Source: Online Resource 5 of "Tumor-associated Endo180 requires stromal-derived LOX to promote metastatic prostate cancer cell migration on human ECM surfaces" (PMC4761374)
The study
The authors film three human metastatic prostate cancer cell lines (PC3, VCaP, DU145) on tissue culture plastic, rat-tail type I collagen, and matrix laid down by human fibroblasts or osteoblasts, and score how the cells move. They also study the collagen receptor Endo180 and the collagen-crosslinking enzyme LOX.

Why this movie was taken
It is one of twelve basic recordings, one per cell line and surface. It shows VCaP cells, a line from a lumbar vertebra metastasis, on a commercial rat-tail type I collagen coating (50 µg/ml) in a 96-well plate. No drug or knockdown is described for this movie. It is a single greyscale panel with no fluorescent marker, clock or scale bar visible. The caption gives 2 frames per hour for 24 h, but the file has only about 22 frames, so the real interval or span is uncertain.

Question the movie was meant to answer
On collagen, do the cells move in groups or singly, and what shape do they have as they move?

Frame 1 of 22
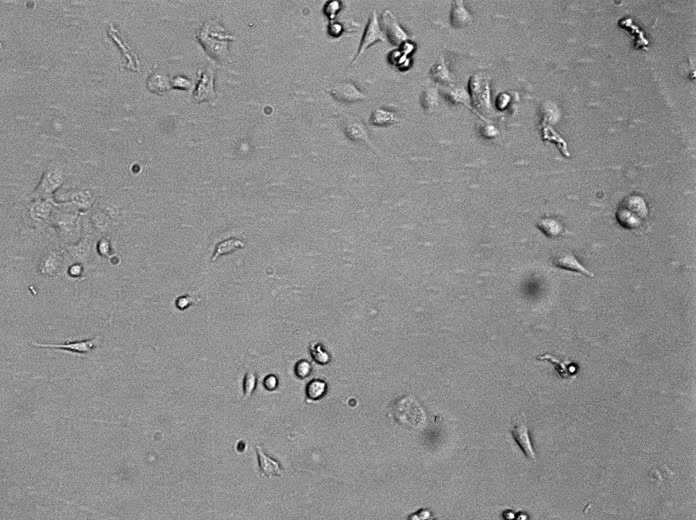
VCaP cells, prostate cancer cells that had colonised a lumbar vertebra, are sitting on a thin coat of type I collagen, the main protein of bone matrix. In other cells, integrins such as α2β1 grip collagen and couple it to actin. Rac-driven protrusion then pushes the front forward, while myosin contraction and adhesion release bring up the rear. Endo180 can bind and internalise collagen. Cadherin junctions, which VCaP cells are known to form, can hold neighbours together, so the balance between matrix grip and cell-cell grip should decide whether cells travel in groups or alone, and in what shape.

At the start the population is sparse and mixed. Several isolated cells have already polarised into spindles or teardrops with a drawn-out tail, so they have adhered and are pulling on the substrate. Others lie flat and broad, including a loose patch of thin cells that touch. Compact, refractile round cells are weakly attached, dividing or dying; one still image cannot say which. One tight pair could be recent daughters or two adhering cells. A few crumpled, highly refractile bodies could be dying cells, debris, or living cells that are blebbing or ruffling. Single cells and small contact groups therefore coexist, but shape alone does not show who is moving.

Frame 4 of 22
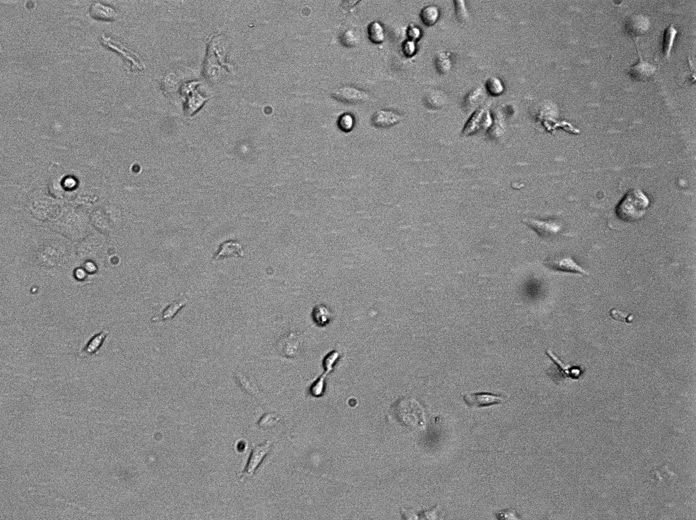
The VCaP cells are adhering and changing shape individually, cycling between rounded and spindle forms. The long-tailed cell withdrew its tail, rounded up, then re-extended along a new axis, as expected if myosin contraction and adhesion release precede fresh actin-driven protrusion. Near the lower edge, another lone spindle turned and shifted position. Elsewhere its neighbours mostly reshaped in place, so elongation alone does not mean travel.

Division is already under way. One round cell became two bodies joined by a thin bridge, probably late cytokinesis. At the margin of the flat patch, a spread cell rounded up, became two refractile bodies, one of them crumpled, and by now one has flattened again while the other is still round. The crumpled body near the upper right corner compacted and gave way to smooth cells, two of them joined by a thin thread, so it was alive and was perhaps blebbing late in its own division. Other round cells have simply flattened or elongated, so they were loosely attached or newly divided rather than dying.

Cell contacts persist as well: the upper cluster swaps positions while staying loosely together, the rest of the flat patch barely moves, and the tight pair drew into a more compact mass, which argues against daughters separating.

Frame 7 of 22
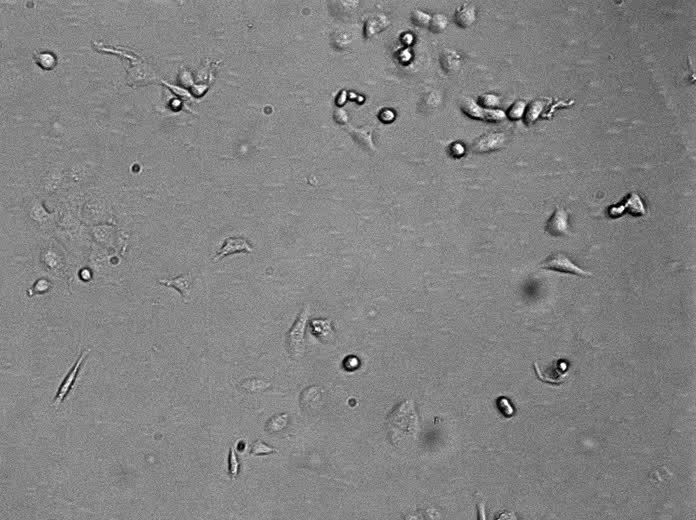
Division continues to add to the movement. The lone spindle near the lower edge rounded up, split into two bodies joined by a narrow bridge, and by now is two small tapered cells. This fits mitotic rounding, in which adhesions loosen and the cortex stiffens, then cytokinesis and renewed spreading on collagen. The earlier bridged pair also came apart, supporting the cytokinesis reading; its likely daughters moved apart, one flattening, the other becoming a spindle and then rounding. In the upper-left clump, too, a cell rounded and became a doublet. The lower-right spindle has rounded into a two-lobed body, perhaps the next division.

Single-cell travel is clearer too: the spindle at the left drew out a long tail, then shortened it as its body advanced the opposite way, consistent with rear release under myosin tension.

Contacts remain fluid. In the upper cluster one cell stretched across its neighbours, then the group re-formed as a compact row. The flat patch reshapes in place. The tight pair showed two lobes, stretched out, and has now contracted into a crumpled, refractile mass without separating, either rounding for mitosis or pulling its adhesions in.

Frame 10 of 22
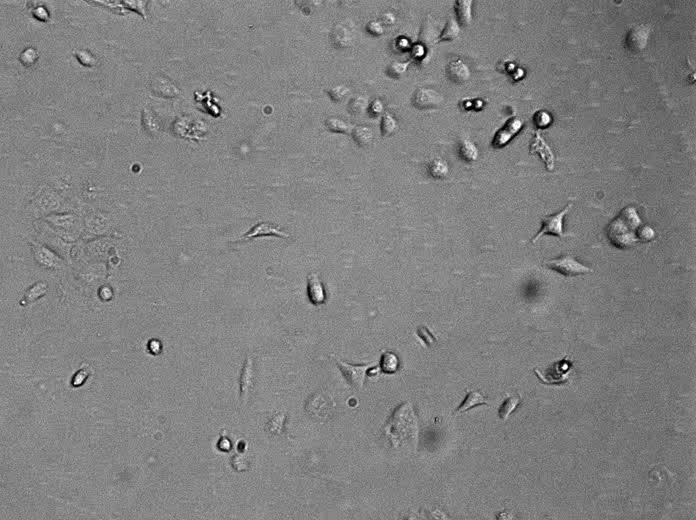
Division and cluster break-up are now both feeding the pool of single cells. The lower-right two-lobed cell was indeed dividing: its halves drew apart until only a long thread joined them, then became two separate tapered cells. Such a thread fits daughters re-gripping collagen and pulling in opposite directions on the cytokinetic bridge. In other cells this traction thins the bridge, but ESCRT proteins normally make the final cut, and high tension can delay it [PMC9730121]. Round cells near the upper clusters also became doublets, and one such pair has already spread, so several divisions are probably under way. Rounding is not always mitotic, though: the left spindle lengthened its tail, then contracted into a compact body without splitting.

The compact upper row has loosened into separate cells, and the upper-left clump has spread apart, suggesting that contacts there are transient. By contrast, the tight pair stayed contracted and refractile, then re-spread as a group of about four lobes. That order favours division of both partners, although lobes hidden by overlap could also have come into view. The group remains cohesive. The flat patch still reshapes in place, as do the two spindles beside that cohesive group.

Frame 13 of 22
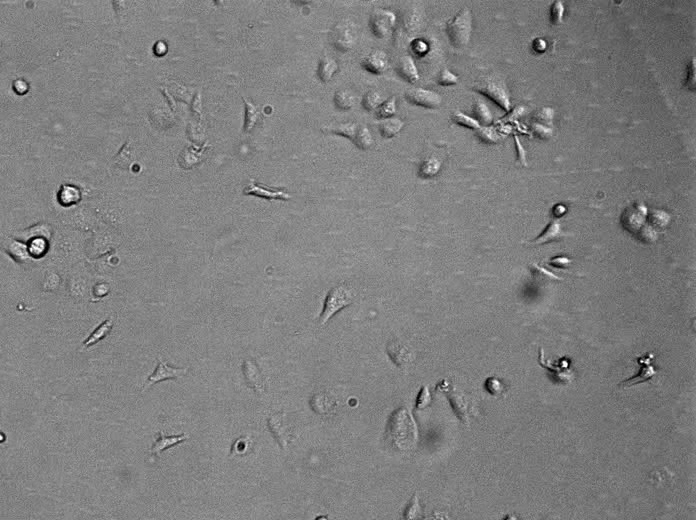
The VCaP cells are proliferating as they migrate, and division now produces both groups and singles. The two spindles beside the cohesive group, which I had described as only reshaping, each rounded up, became doublets and gave pairs of slender cells that stay close, so both divided.

Near the upper cluster, rounded and bridged cells split, and the resulting cells spread and gathered around one flat, ruffled cell in a radial rosette. Local divisions plus recruitment of neighbours probably built it, with cadherin contacts perhaps holding the centre while outer cells pull on collagen. The compact four-lobed group rearranges internally yet sheds no one, consistent with strong junctions.

Elsewhere cells travel alone: the triangular central cell narrowed and advanced about a body length, and an elongated cell, apparently arriving from beyond the right edge, moved well into the field. Round, refractile cells have appeared in the flat patch, which is thinning out; they may be entering mitosis. The crumpled body near the upper-left clump has given way to spread cells, so it was probably alive, not debris.

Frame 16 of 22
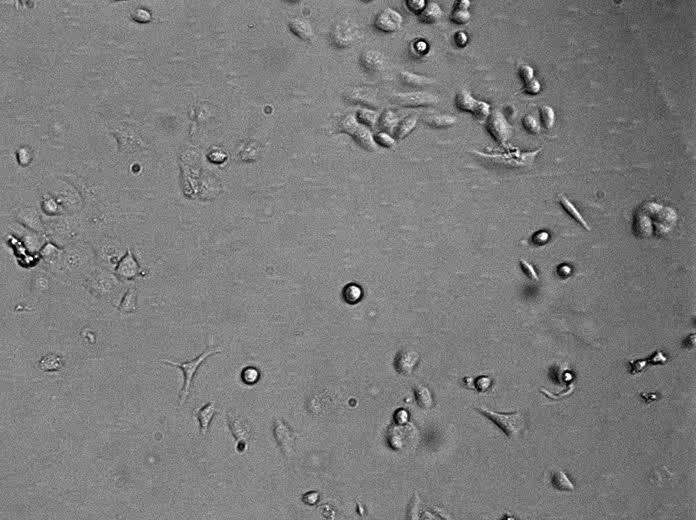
The VCaP rosette has come apart, so its contacts were transient, as when matrix traction outcompetes junctions. Its radial cells pulled away, and the ruffled central cell contracted, then stretched into a crescent with two pointed ends, probably anchored on collagen at both. A slender cell above it rounded and now forms part of a doublet, by division or by meeting a neighbour. Alongside, the upper cluster regathered into a tighter group, while the compact multilobed group stayed together and curled around a central gap, so cohesion varies within one line.

The flat patch supports my mitosis guess twice: one round cell became a doublet, then thin, spread cells replaced it, and the second gave way to two small bodies that flattened. Another cell then rounded beside them and is now a long, crumpled, refractile body. Blebbing late in division is likely, because rounding came first, but death is not excluded.

The formerly triangular central cell kept travelling alone, covering about another body length with a thin tail trailing its compact body, and has now reached the upper-left clump. A different pointed cell, lower in the centre, moved little, put out several short points, then rounded abruptly, probably entering mitosis. A lone cell below the patch extended three long arms, so single cells are not all simple spindles.

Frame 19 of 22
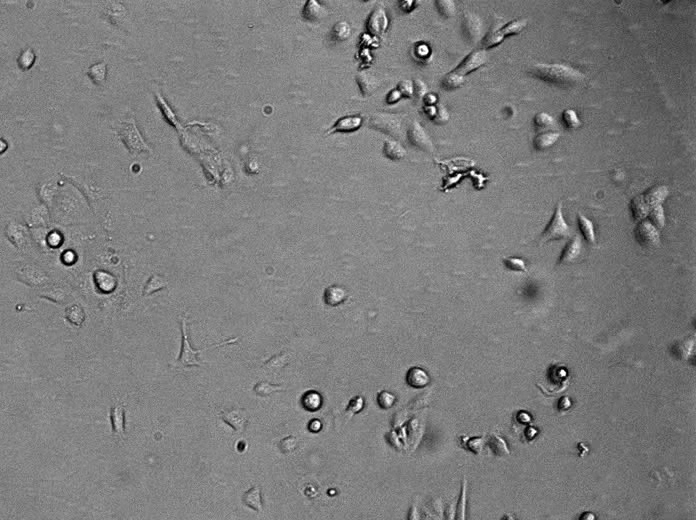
The VCaP cells' rounding is mostly mitotic, and divisions keep supplying cells that re-spread on collagen. The pointed central cell that had rounded did divide, as I guessed: it became a bridged doublet, though only one likely daughter remains traceable nearby. The round cell beside the three-armed cell also split, leaving two flat, spread cells. In the flat patch, two refractile doublets appeared; one pair still looks round, so re-adhesion can be slow.

The patch's crumpled body quickly gave way to small, smooth, rounded cells. With the rounding that preceded it, this favours division with strong surface blebbing over death; in other cells, blebs commonly form at the poles during anaphase, where they relieve pressure differences [PMC8065111]. The rosette's former central cell ruffled strongly and has now collapsed into a similar crumpled form with two arms, so it may be dividing too; its fate is still open.

The upper cluster briefly tightened, then broke apart. The compact multilobed group closed its gap and elongated without shedding a cell, while nearby slender cells drew into a loose trio. The three-armed cell collapsed to a spindle, then re-branched, showing that arms are probed and withdrawn individually.

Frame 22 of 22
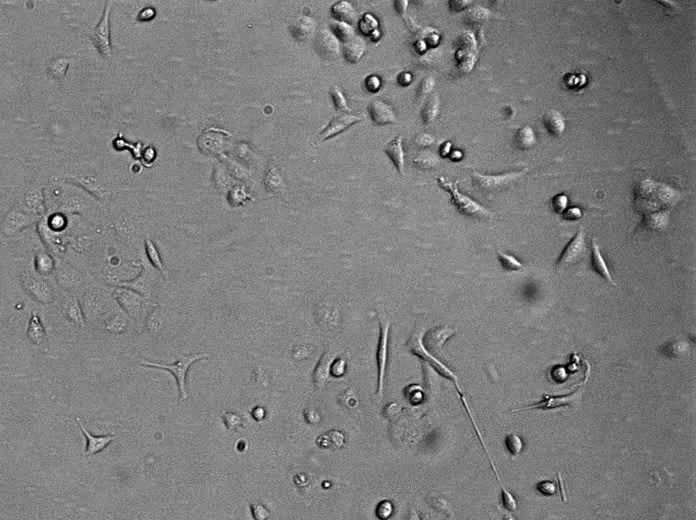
The VCaP cells are still dividing, re-spreading and dispersing, mostly as individuals. The rosette's collapsed central cell was alive: its crumpled form gave way to two round bodies beside a ruffled fringe, then to spread cells, one still ruffled at one end. That sequence supports division with intense cortical blebbing. Near the upper-left clump, two round cells are now joined by a crumpled strand, either the same process or two cells that have met.

In the lower right, two cells moved apart while the thread between them roughly doubled in length, to about three cell lengths. A small bead stays on the thread near one cell and resembles a midbody, which favours a cytokinetic bridge, but a stretched tail or contact is not excluded; either way the cells pull in opposite directions on collagen. The loose trio lost a member as a refractile doublet appeared beside it, through either division or re-pairing.

The multilobed group flattens but stays together, so junctions still dominate there. The three-armed cell re-extends with little travel. Overall, spindles and branched single cells coexist with mostly transient groups.

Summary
VCaP cells move on collagen by gripping it, extending a front and pulling in the rear. Integrins, actin and myosin probably drive this, as in other cells, while cadherin junctions may oppose dispersal. At two frames per hour the movie spans about 10.5 h; if it covers 24 h, frames are about 1.1 h apart, so I use frame numbers.

In frames 1–4, sparse cells switched between rounded and spindle shapes, and the first divisions appeared. By frames 7–10, a long-tailed spindle had advanced and shortened its tail, and dividing cells had rounded, formed bridged doublets and re-spread as separate cells. From frame 10 to 16 a triangular central cell crossed about two body lengths alone to reach the upper-left clump. Around frame 13, cells gathered into a rosette around a ruffled cell; it had dispersed by frame 16. In frames 15–17 a second central cell rounded and divided. By frame 22, cells covered roughly 1.6 times their starting area, through division, spreading and some immigration. The flat patch remained loose, while one compact multilobed group, which probably grew from a dividing pair (frames 7–9), stayed cohesive throughout.

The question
On collagen, most VCaP cells that clearly travelled did so singly. Moving cells were mainly spindles, teardrops or tapered triangles, often tailed (frames 4, 7, 10 and 13); some single cells were branched, but the three-armed cell travelled little (frames 16–22). Direction was not always held: the left spindle moved one way to frame 9, contracted, then went back more than a body length by frame 14. Groups formed, but the rosette and upper clusters came apart (frames 13–19), and the multilobed group reshaped with little net travel (frames 10–22). I saw no sustained collective migration. In the companion field on plastic, VCaP cells stayed more in pairs and compact islands.

The movie answers partly: shape and largely single movement are clear, but coarse sampling breaks cell identities, separating daughters can resemble migration, and one field cannot give reliable proportions.

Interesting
1. Long thread, frame 22. Two cells are joined by a thread about three cell lengths long, with a bead on it in frames 21 and 22. It could be an unsevered cytokinetic bridge with its midbody, a retraction tail or a tunnelling nanotube. Its stretching is clear; its identity is uncertain. In other cells, high tension can delay the final cut of such bridges [PMC9730121]. Faster imaging with tubulin, membrane and midbody (CEP55) markers would separate these.

2. Crumpled cells are often dividing. Several crumpled, refractile bodies gave way to pairs or small groups of smooth cells (frames 1–4, 15–17 and 18–21), and the patch bodies were round first. Blebbing late in division fits best; elsewhere, blebs commonly form at the poles in anaphase [PMC8065111]. I am confident that these cells were alive, less so about the mechanism. Histone and myosin reporters, a death dye and ROCK inhibition would test it.

3. Frequent division, uneven cohesion. At least 15 likely divisions occur in a field that starts with about 50 cells, although VCaP cells are usually described as slow-growing and clustered. So many divisions would be more plausible over 24 h than 10.5 h. Collagen might promote scattering, or the culture may be heterogeneous or misidentified. Repeated division is well supported; the cause is a guess. Lineage tracking on plastic and collagen, E-cadherin staining and STR profiling would help.

